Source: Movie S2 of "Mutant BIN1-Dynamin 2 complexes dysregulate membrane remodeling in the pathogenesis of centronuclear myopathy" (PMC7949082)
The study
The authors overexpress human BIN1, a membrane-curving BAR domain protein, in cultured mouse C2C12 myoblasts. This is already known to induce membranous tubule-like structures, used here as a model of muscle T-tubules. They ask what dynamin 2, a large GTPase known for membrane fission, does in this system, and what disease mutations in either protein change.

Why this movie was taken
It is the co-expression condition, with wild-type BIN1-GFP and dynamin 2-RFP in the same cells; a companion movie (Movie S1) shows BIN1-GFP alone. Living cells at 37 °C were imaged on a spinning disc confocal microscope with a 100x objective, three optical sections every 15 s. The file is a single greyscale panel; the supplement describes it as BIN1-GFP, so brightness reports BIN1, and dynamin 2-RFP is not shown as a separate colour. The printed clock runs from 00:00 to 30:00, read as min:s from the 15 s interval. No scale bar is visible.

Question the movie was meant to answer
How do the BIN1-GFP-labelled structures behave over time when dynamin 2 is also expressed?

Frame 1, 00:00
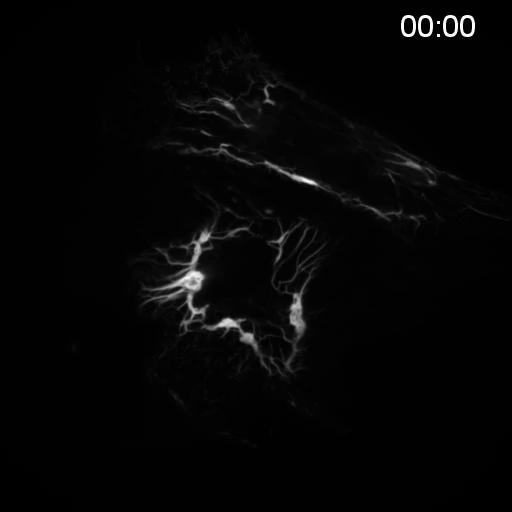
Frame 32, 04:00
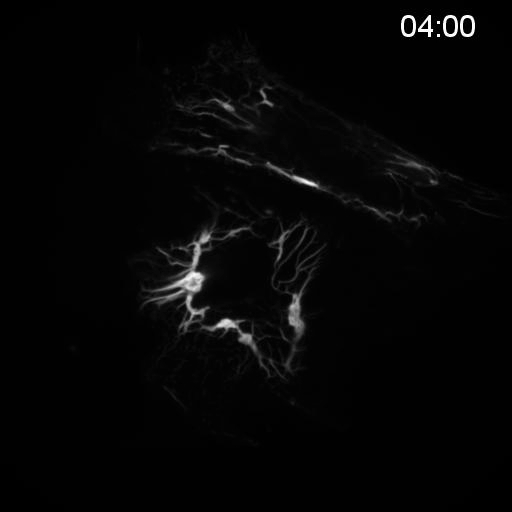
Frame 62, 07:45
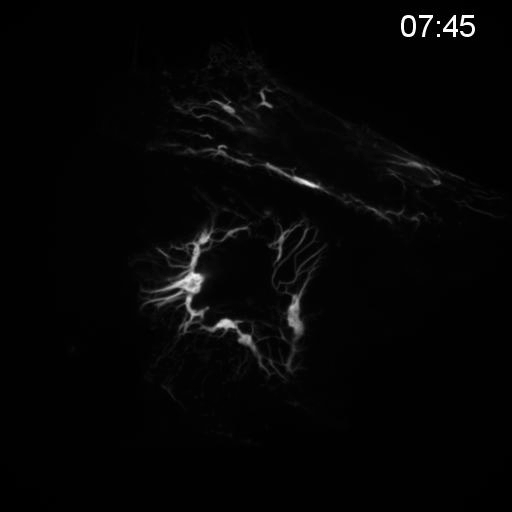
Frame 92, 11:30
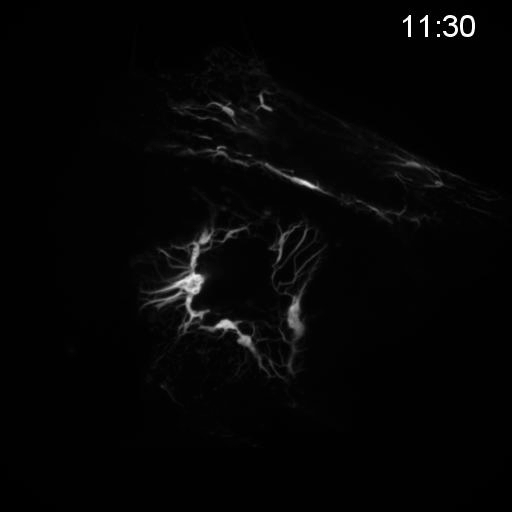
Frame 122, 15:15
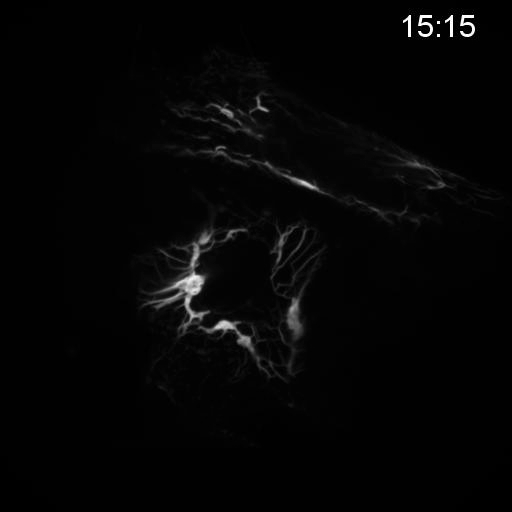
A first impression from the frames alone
A BIN1 rosette with a dim core becomes a filled, angular mass while tubules keep radiating from it. Seen: the hub is a scalloped ring with a dim centre in the first minutes. It shows several small pockets at about 11:30-15:15, then a fuller body drawn to a point on its nuclear-facing side from about 19:00 to 30:00. Many tubules converge on it throughout, mainly from one side. Established: BIN1 with caveolae is reported to form ring-shaped platforms from which T-tubules emerge in muscle cells. Inference: the hub may be a cluster of such rings, or a vacuole-like compartment, whose lumen collapses, subdivides or fills with packed tubules. That would be slow remodelling of a tubule-organising centre inside an apparently static network. A slow focus change is the main rival.

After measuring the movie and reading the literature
A hollow BIN1 hub gradually looks filled
In one muscle-precursor cell, a bright knot of BIN1-coated membrane from which tubules fan out starts as a scalloped ring with a dim middle and over 30 minutes looks like a filled, pointed mass, but the movie cannot show whether the knot changed or the focal plane slid through it.

First, the missing test: only the original optical sections or a z-stack over time can separate a changing hub from a changing viewpoint. The file is a single grey panel, and the Methods do not say how its three sections were combined. No second comparable hub was available, so everything below concerns 1 hub in 1 cell.

The reader's description of the image is right. Where a fan of BIN1 tubules meets the edge of the presumed nucleus, the hub begins as a scalloped ring with a dim centre. Core brightness relative to rim rises from 0.77 to about 0.96. The deepest pit stays at grey 120-124 for about 12 minutes, then rises to about 169, while hub signal remains within a few percent. The late outline is pointed towards the presumed nucleus. The 'several pockets' stage is weaker: four pits were detectable from the start, and one small pit was found in only 7 of 15 windows.

Simple blur does not explain the change, because blurring the early hub enough to fill it would nearly halve its edge gradient, which in fact is unchanged. A slow slide or tilt of the plane does remain, and I now favour it slightly (about 50% against 40% for real remodelling). The right-hand mass of the same cell loses 33% of its signal and blurs. Three of four reference regions lose sharpness as the core fills, and hub fine texture itself falls. By eye, pits in two other masses fade at about the same time. Against a plane change, the upper cell keeps its sharpness and the hub keeps its edge and signal.

Mechanism is untested. The nearest paper opened, PMC10281672, shows BIN1-caveolae rings with radiating tubules at about 0.67-0.75 um. With an inferred 0.26 um pixel, this dim core is about 2 um, so it is not one such ring; a ring cluster or a lumen would need caveolin-3, a fluid marker or electron microscopy.

The source paper does not report the change. Fig. 1D shows the hub saturated white and follows selected tubules; Figs 2-4 and S1 do not address it. Movie S1 has no matching hub, so nothing can be said about dynamin 2. What is left as new is a single-object observation, real in the image and uncertain in cause, not found in an openly licensed literature searched by title and abstract.

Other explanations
1) Real internal rearrangement of packed BIN1 membrane, about 40%. For: sharp hub edge, constant signal, gradual decay of texture similarity (0.96 to 0.73), new pointed outline. Against: all of these would also follow from a plane slide; no second hub repeats it.
2) Defocus blur alone, about 3%. Against: filling the early hub by blur needs sigma ~2 px and cuts the edge gradient 56 to 30; the real late edge is 57. For: hub fine texture does fall, 0.130 to 0.088.
3) Bleaching, saturation, display scaling or in-plane drift, about 2%.
4) Collapse of a fluid-filled lumen, about 4%: no lumen marker, untested.
5) Merging of BIN1-caveolae rings, about 1%: with an inferred ~0.26 um pixel (100x, 2x2 bin; typical 13 um camera pixel, no relay assumed) the hub is ~5 um and its core ~2 um, against rings of ~0.67-0.75 um. Small pits could be ring-sized but are near the resolution limit; caveolin-3 is not imaged.

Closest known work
Nearest: PMC10281672 (opened in part): BIN1-GFP and caveolin-3 rings with tubules emerging radially, including live imaging. Same: BIN1, ring, radiating tubules. Differs: rings ~0.67-0.75 um in myotubes; in vitro rings persist over minutes. Left as new, if real: internal filling of a several-um hub.
PMC4556691 (opened in part): large BIN1/DHPR-positive aggregates in Ehd1-heterozygous fibres; not followed over time.
PMC9181712 (opened in part): the authors' review; dynamin 2 stabilises tubules; no hubs in passages read.
PMC7381618 (opened in part): Bin1b makes a plasma-membrane-connected tubule system in BHK cells; no hub filling in passages read.
Not opened, search openings only: PMC3995651, PMC10873525, PMC5780043.

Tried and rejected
Early crops and hub measurements were misplaced (hub values) and discarded after locating the hub. Two pit trackers failed (pore blocks of); a pit finder that detects the visible large pit replaced them. Blur alone rejected. Saturation and signal loss rejected. Other dense masses in Movie S2 inspected only by eye: no second full ring-to-filled change, but pits fading in two at about the same time, which counts against local remodelling. Movie S1 offers no matching hub. Literature searches found no direct match. On re-checking, the preference for remodelling was lowered from about 50% to 40%, because the common timing and falling sharpness elsewhere had been underweighted.

